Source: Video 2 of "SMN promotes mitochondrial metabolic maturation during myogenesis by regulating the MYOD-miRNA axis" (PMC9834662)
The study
The authors use human iPSCs, mouse C2C12 cells and muscle stem cells from a mouse model of spinal muscular atrophy (Δ7-SMA) to ask what SMN does during muscle differentiation, and whether two microRNAs, miR-1 and miR-206, affect myotubes from these mice.

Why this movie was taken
It is the wild-type reference for comparison with Δ7-SMA myotubes with or without the microRNAs. Muscle stem cells from the tibialis anterior of neonatal wild-type mice (Smn+/+; SMN2+/+; SMNΔ7+/+) were cultured into myotubes in 2% horse serum for 3 days, then filmed under continuous square-wave electrical stimulation (25 V). Single panel: a transmitted-light view, with a coloured motion map from the SI8000 Cell Motion Imaging System laid over it. The first frame shows no overlay; the last does, with the label "ROI 0". The colours represent analysed motion, not a fluorescent marker; no colour key is shown. Frame interval and scale are not given.

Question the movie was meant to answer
Under electrical stimulation, where and when is motion detected in this wild-type culture, and how large is it?

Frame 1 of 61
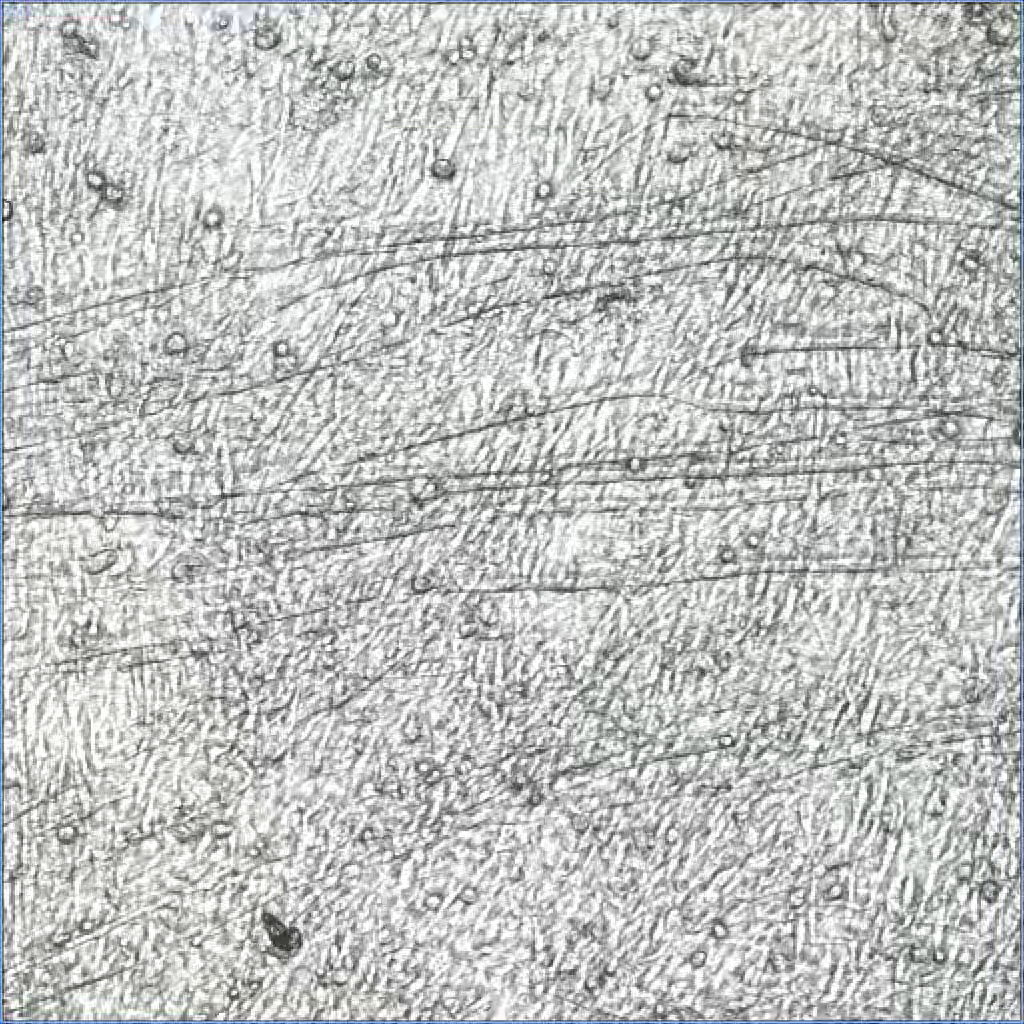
Muscle stem cells from a neonatal wild-type tibialis anterior have been given three days in low serum to leave the cell cycle, align and fuse into multinucleated myotubes. Long, nearly straight, roughly parallel edges cross much of the field and probably mark the sides of these myotubes, although nuclei and striations cannot be resolved. The small round bodies scattered among them are probably unfused, loosely attached or dying cells. The finer oblique texture could be mononucleated cells, matrix or the culture surface.

In skeletal muscle generally, a sufficiently strong field pulse depolarises the membrane. The channel Cav1.1 acts as the voltage sensor and triggers the ryanodine receptor RyR1 (PMC6053751); calcium leaves the sarcoplasmic reticulum and binds troponin, and myosin pulls on actin. SERCA pumps clear the calcium so the fibre relaxes. Visible shortening therefore tests the whole chain, including sarcomere assembly, which young myotubes may not all have completed. Here it sets the wild-type standard for SMN-deficient cells.

No motion overlay is present, so this frame gives the culture's layout but no evidence of contraction. A single image cannot separate resting myotubes from an analysis that has not yet begun. Neighbours dragged by a contracting myotube could also register as moving later.

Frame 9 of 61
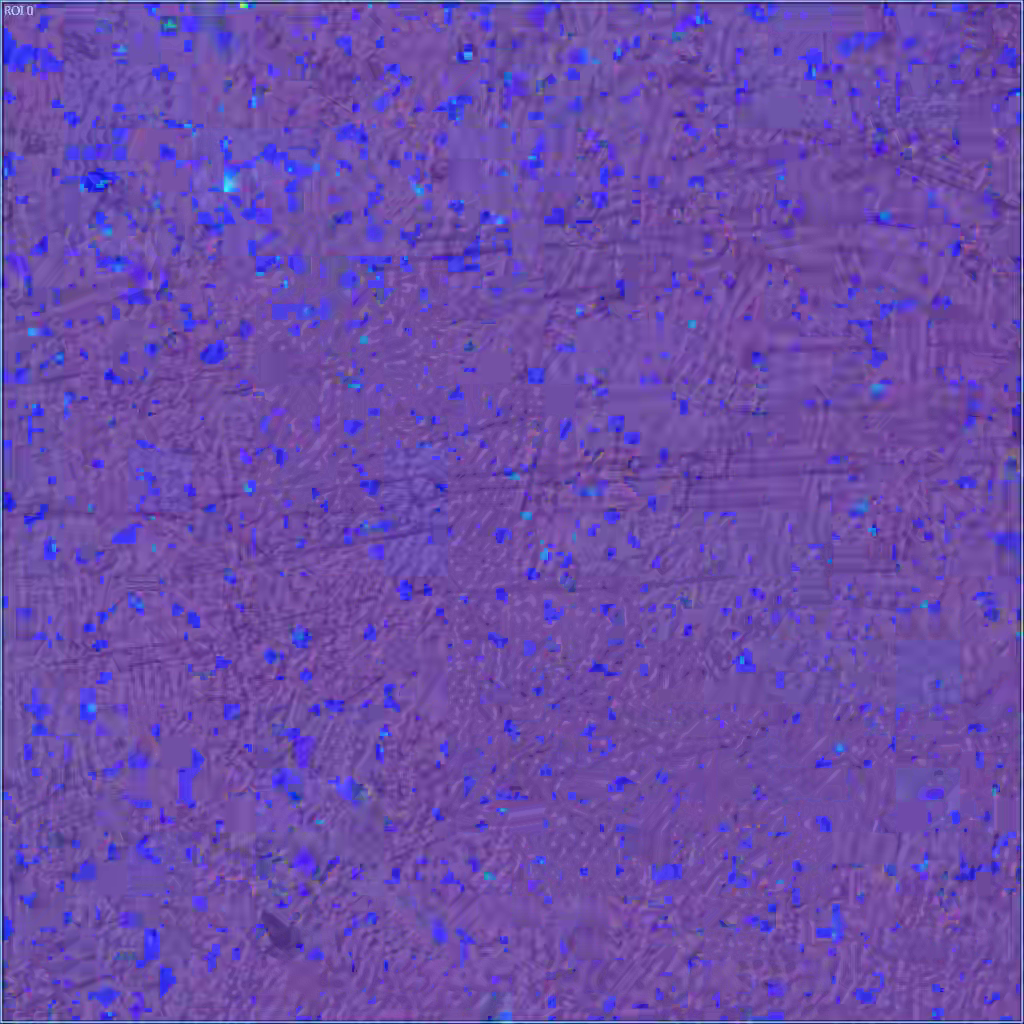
The culture shows no coordinated twitch in this interval, but it may be settling after one that began before the analysis display. In the first map, motion patches are most crowded where several long myotube edges run together, and a faint elongated streak lies along a separate myotube, or small group, well away from them. The crowding thins out within one frame, while the streak fades over two or three. That order fits a bundle that has almost finished moving and an outlying myotube that finishes later, as calcium is pumped back and elastic elements recoil. The overlay's appearance marks the start of the display, not the onset of contraction.

A weaker, more diffuse return then spreads over much of the culture and subsides to the sparse patches seen now, with one slightly stronger spot among the small round bodies. These patches are small, ignore myotube axes and do not build at the bundle, so drifting loose cells, analysis noise or video compression explain them better than twitches. Without pulse timing or a colour key, neither pacing nor contraction strength can be judged.

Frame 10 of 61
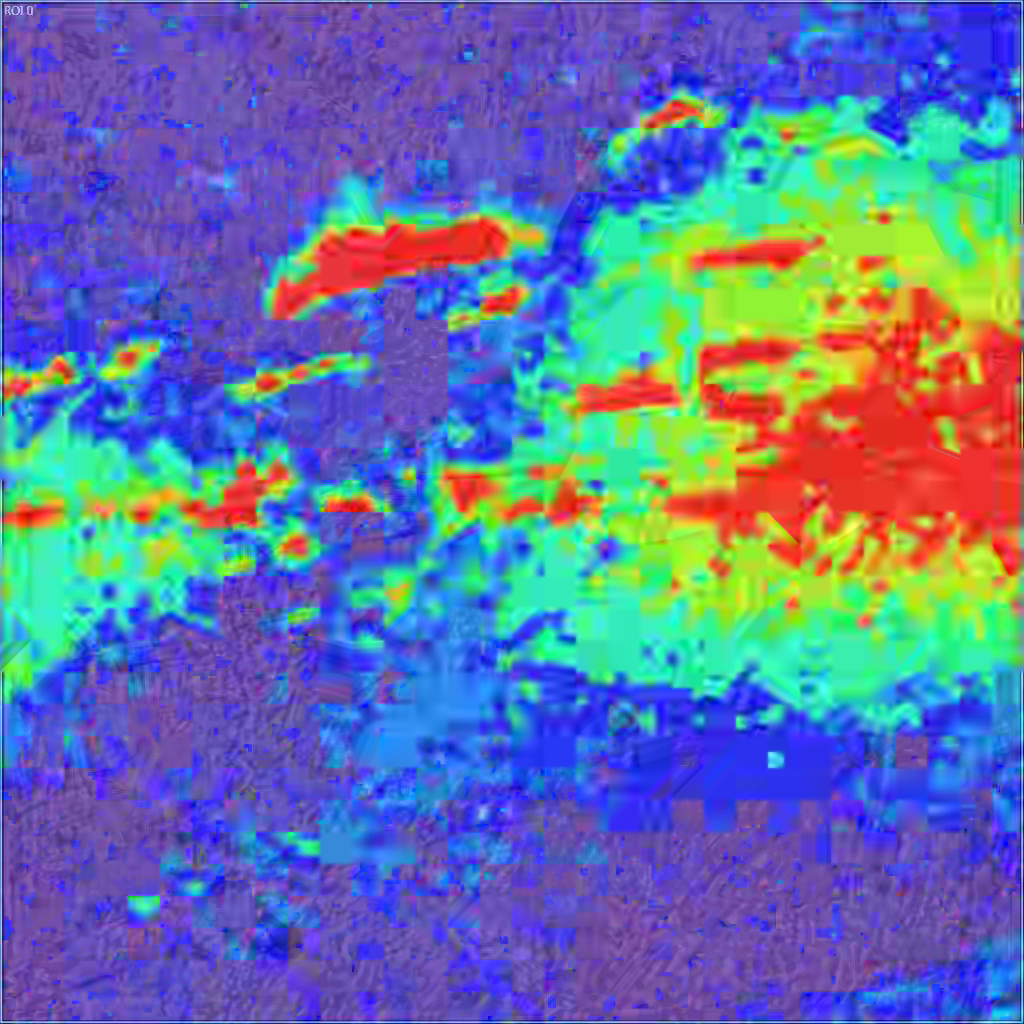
The myotubes now twitch together: within one frame, motion goes from scattered specks to long bands following the myotube axes, with a broad core where several long myotubes run side by side. Near-simultaneous onset in separate bands fits field pulses depolarising many myotubes at once, with calcium release then driving sarcomere shortening. Pulse timing is not shown, so a spontaneous twitch remains possible, and the map alone cannot tell shortening from relaxation.

The core is ringed by progressively different motion levels, probably weaker outward, as expected if contracting myotubes drag attached neighbours and matrix; the moving area therefore overstates how many cells contract. One isolated, sharply bounded band away from the core is probably a single myotube or small bundle pulling by itself. Large areas stay near background, arguing against a whole-dish jolt and suggesting that cells there are unfused, immature or uncoupled.

Against this response, the earlier specks look mostly like analysis background rather than small twitches.

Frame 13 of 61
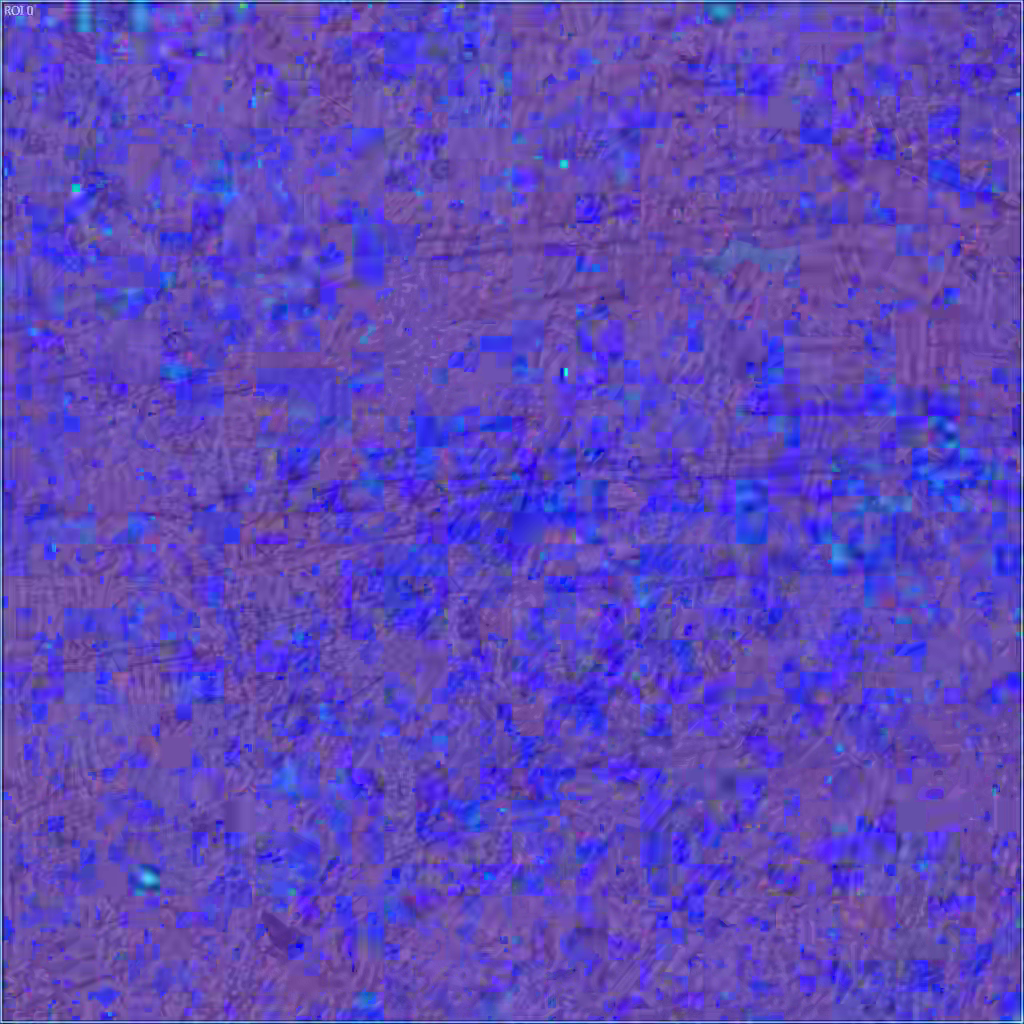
The bundle shortens, stops and then gives back most of its movement, but the culture is not yet back at rest. The strong motion collapses within one frame, leaving a weak remnant, then returns more weakly along the same bundle before fading to scattered specks. In cell sheets analysed with this system, motion speed is tracked, with separate contraction and relaxation peaks (PMC7511828), so quiet here means that cells are still, not that they have relaxed.

The unanalysed recording of this field shows which it is. The bundle's core is drawn along its axis toward the middle of the culture, then recoils to about a tenth of its peak displacement. Its surround stays shifted, and the isolated myotube or small group, pulled sideways at onset, has not moved back; this explains its lack of a matching return. The myotubes therefore probably still hold some tension. In skeletal fibres generally, calcium release falls off within tens of milliseconds even while depolarisation continues (PMC6053751), so a brief peak followed by weaker sustained force is possible. A counter-pull from parts of the same cells outside the view could also draw the core back.

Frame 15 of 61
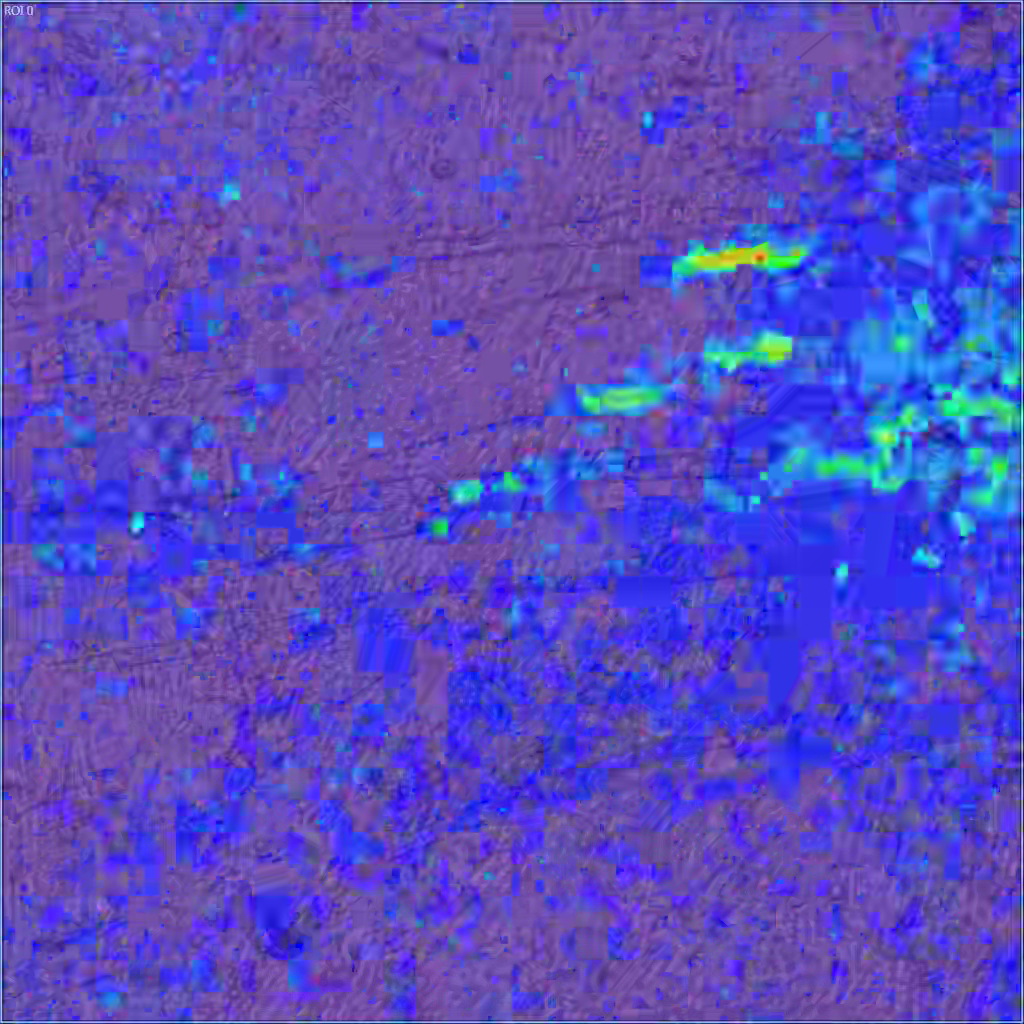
The myotubes begin to let go of the contraction that started five frames earlier. Motion builds again as separate bands along the myotube axes and a broader moving area at the bundle, after a weak, patchy rise one frame before. This looks like a second twitch on the map, which shows no direction, but in the unanalysed recording of this field the cells are still displaced from rest at this point, and their next movement is back toward their starting positions. Calcium is then probably falling low enough for the remaining cross-bridges to detach, so stretched elastic elements can pull the cells out again.

The strongest band stands apart from the bundle, and weak motion was already there a frame or more earlier, so its release probably starts first. The bands cover only segments of the long edges. A myotube anchored at both ends and shortening evenly would move little overall, so these may be stretches where stronger sarcomeres pull weaker ones, or where attachment is loose. Low motion elsewhere therefore need not mean no contraction, which qualifies my earlier reading of quiet areas as unfused, immature or uncoupled.

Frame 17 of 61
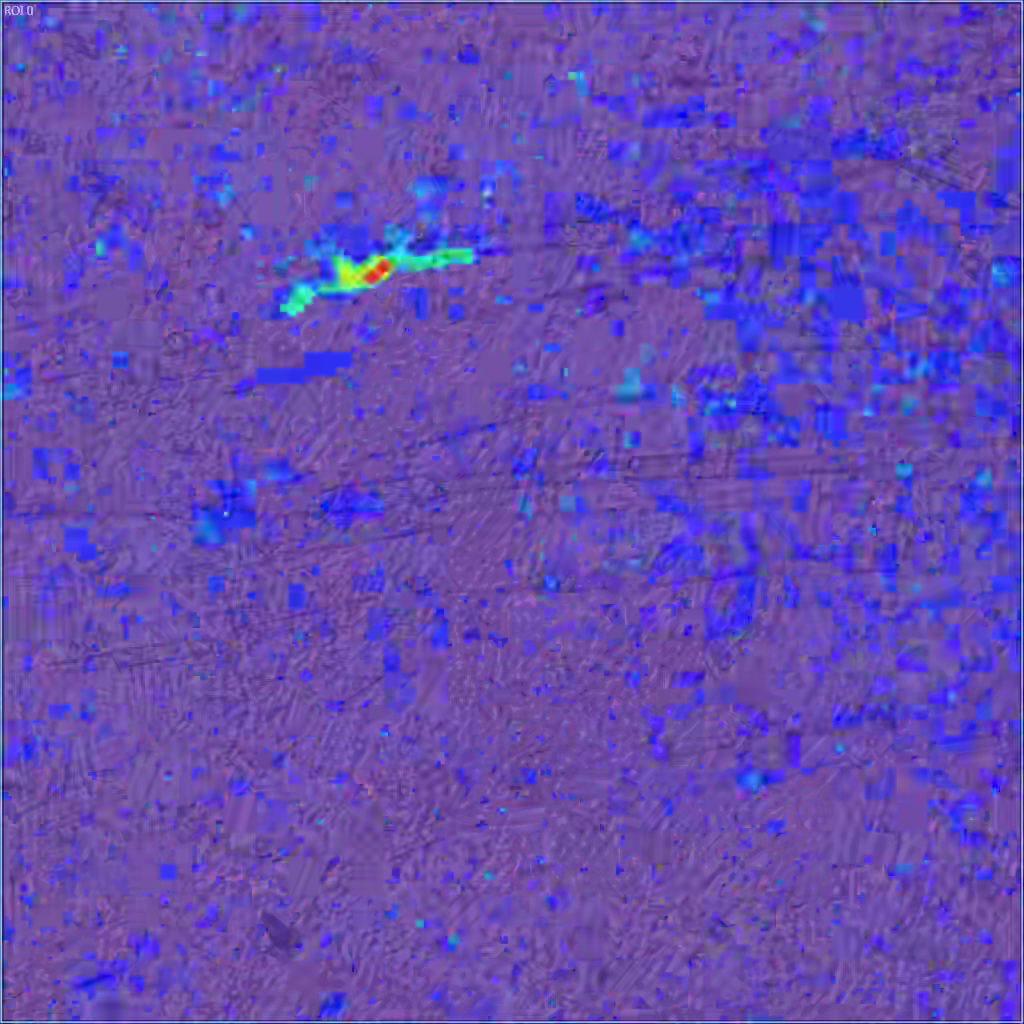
The bundle finishes letting go while one myotube, or a small group, well away from it springs back later. The bundle's bands lose most of their motion in one frame, leaving broad, weak movement that then breaks into scattered patches. Meanwhile the outlying band, still until now, becomes the strongest in the field and stays so for two frames. A second, smaller patch peaks for one frame and fades.

The outlying movement is a return, not a late contraction: in the unanalysed recording of this field, these cells moved sideways with the main contraction, stayed there while the map was quiet, and now travel most of the way back to their starting position. The lag therefore belongs to relaxation. Slower calcium clearance, sarcomeres that hold force longer, or a slack stretch released only when its neighbour lets go could each explain it. The mostly sideways path, across the cell's long axis, favours a bowed or loosely held stretch being pulled and freed, though that is a guess. Two frames of motion match a release slower than the original pull.

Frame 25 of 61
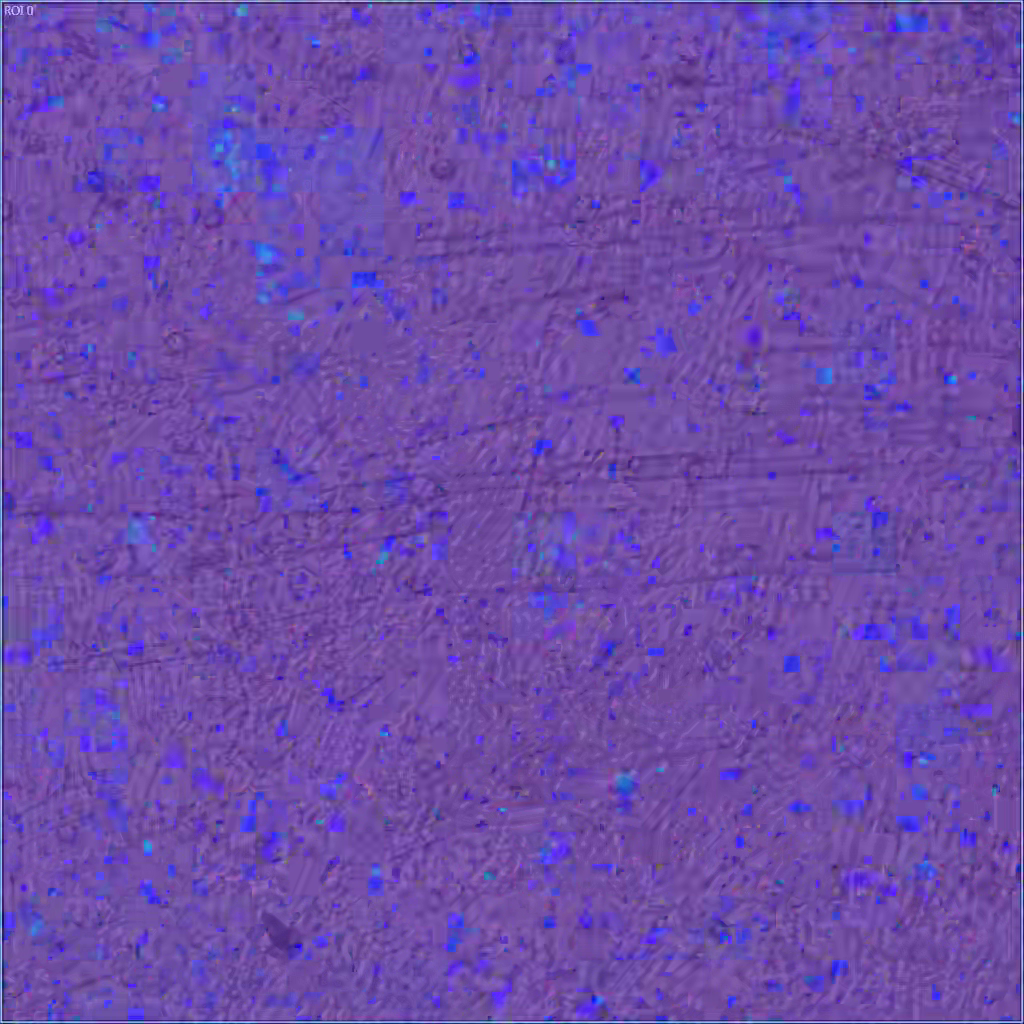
The myotubes have relaxed and stay quiet, with no new contraction. The outlying myotube or small group finishes last: its band weakens, breaks into separate segments and fades to a trace by frame 20. Its motion thus outlasts the bundle's, with a tail that fits uneven relaxation along its length, as calcium is pumped back and sarcomeres recoil at different rates. In the unanalysed recording of this field, the bundle, the opposite side and the outlying cells are all back at their starting positions by about frame 19, so this quiet is true rest, unlike the pause before frame 15.

One complete contraction has therefore taken about eight to ten frames: abrupt movement, a held period and a staggered return. 

Weak specks spread abruptly over nearly the whole field at frame 21, then thin out. They ignore myotube axes and do not build at the bundle, so they are probably analysis or compression noise, or a tiny whole-field shift; the similar diffuse rise before the first contraction may be the same. Small spots near the outlying myotube persist and may be loose cells.

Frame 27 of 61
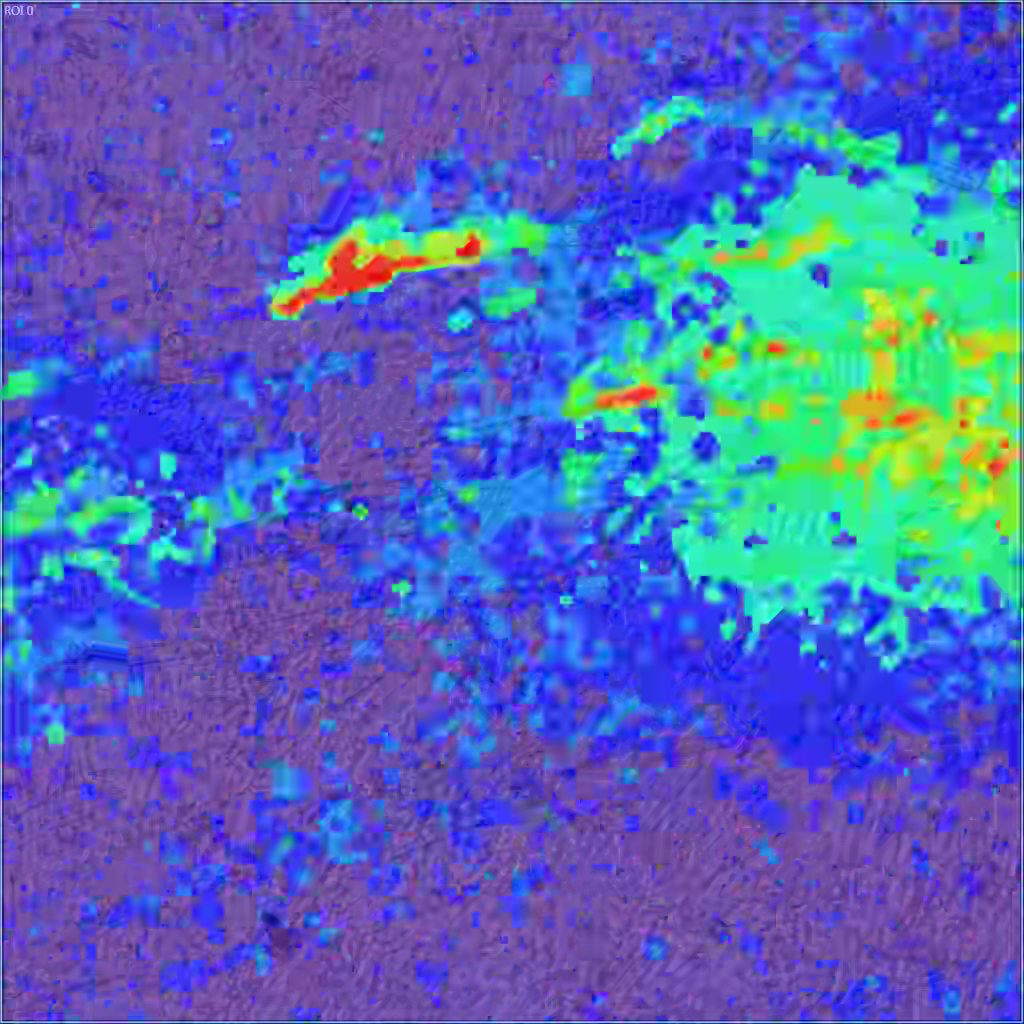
The myotubes contract again after a true rest: the culture is still quiet one frame earlier, then the bundle, a separate myotube or small group, and cells on the opposite side all move at once. Near-simultaneous onset at separated sites again fits a field pulse triggering calcium release in many myotubes together. The outlying cells start promptly here, so the lag they showed around frame 17 is a delay in letting go rather than in responding. With the movement at frame 15 counted as release, this is the second contraction onset, 17 frames after the first; two onsets cannot yet establish a rhythm.

Around the bundle, streaks of strongest motion along the myotube axes sit within a broad, fairly even moving area, probably attached cells and matrix dragged along. Some long edges move toward both ends while their middle stays nearly still. The unanalysed recording of this field shows the two sides moving toward each other, the bundle several times farther than the opposite side, as expected if loosely held regions are drawn toward a nearly stationary middle by shortening myotubes.

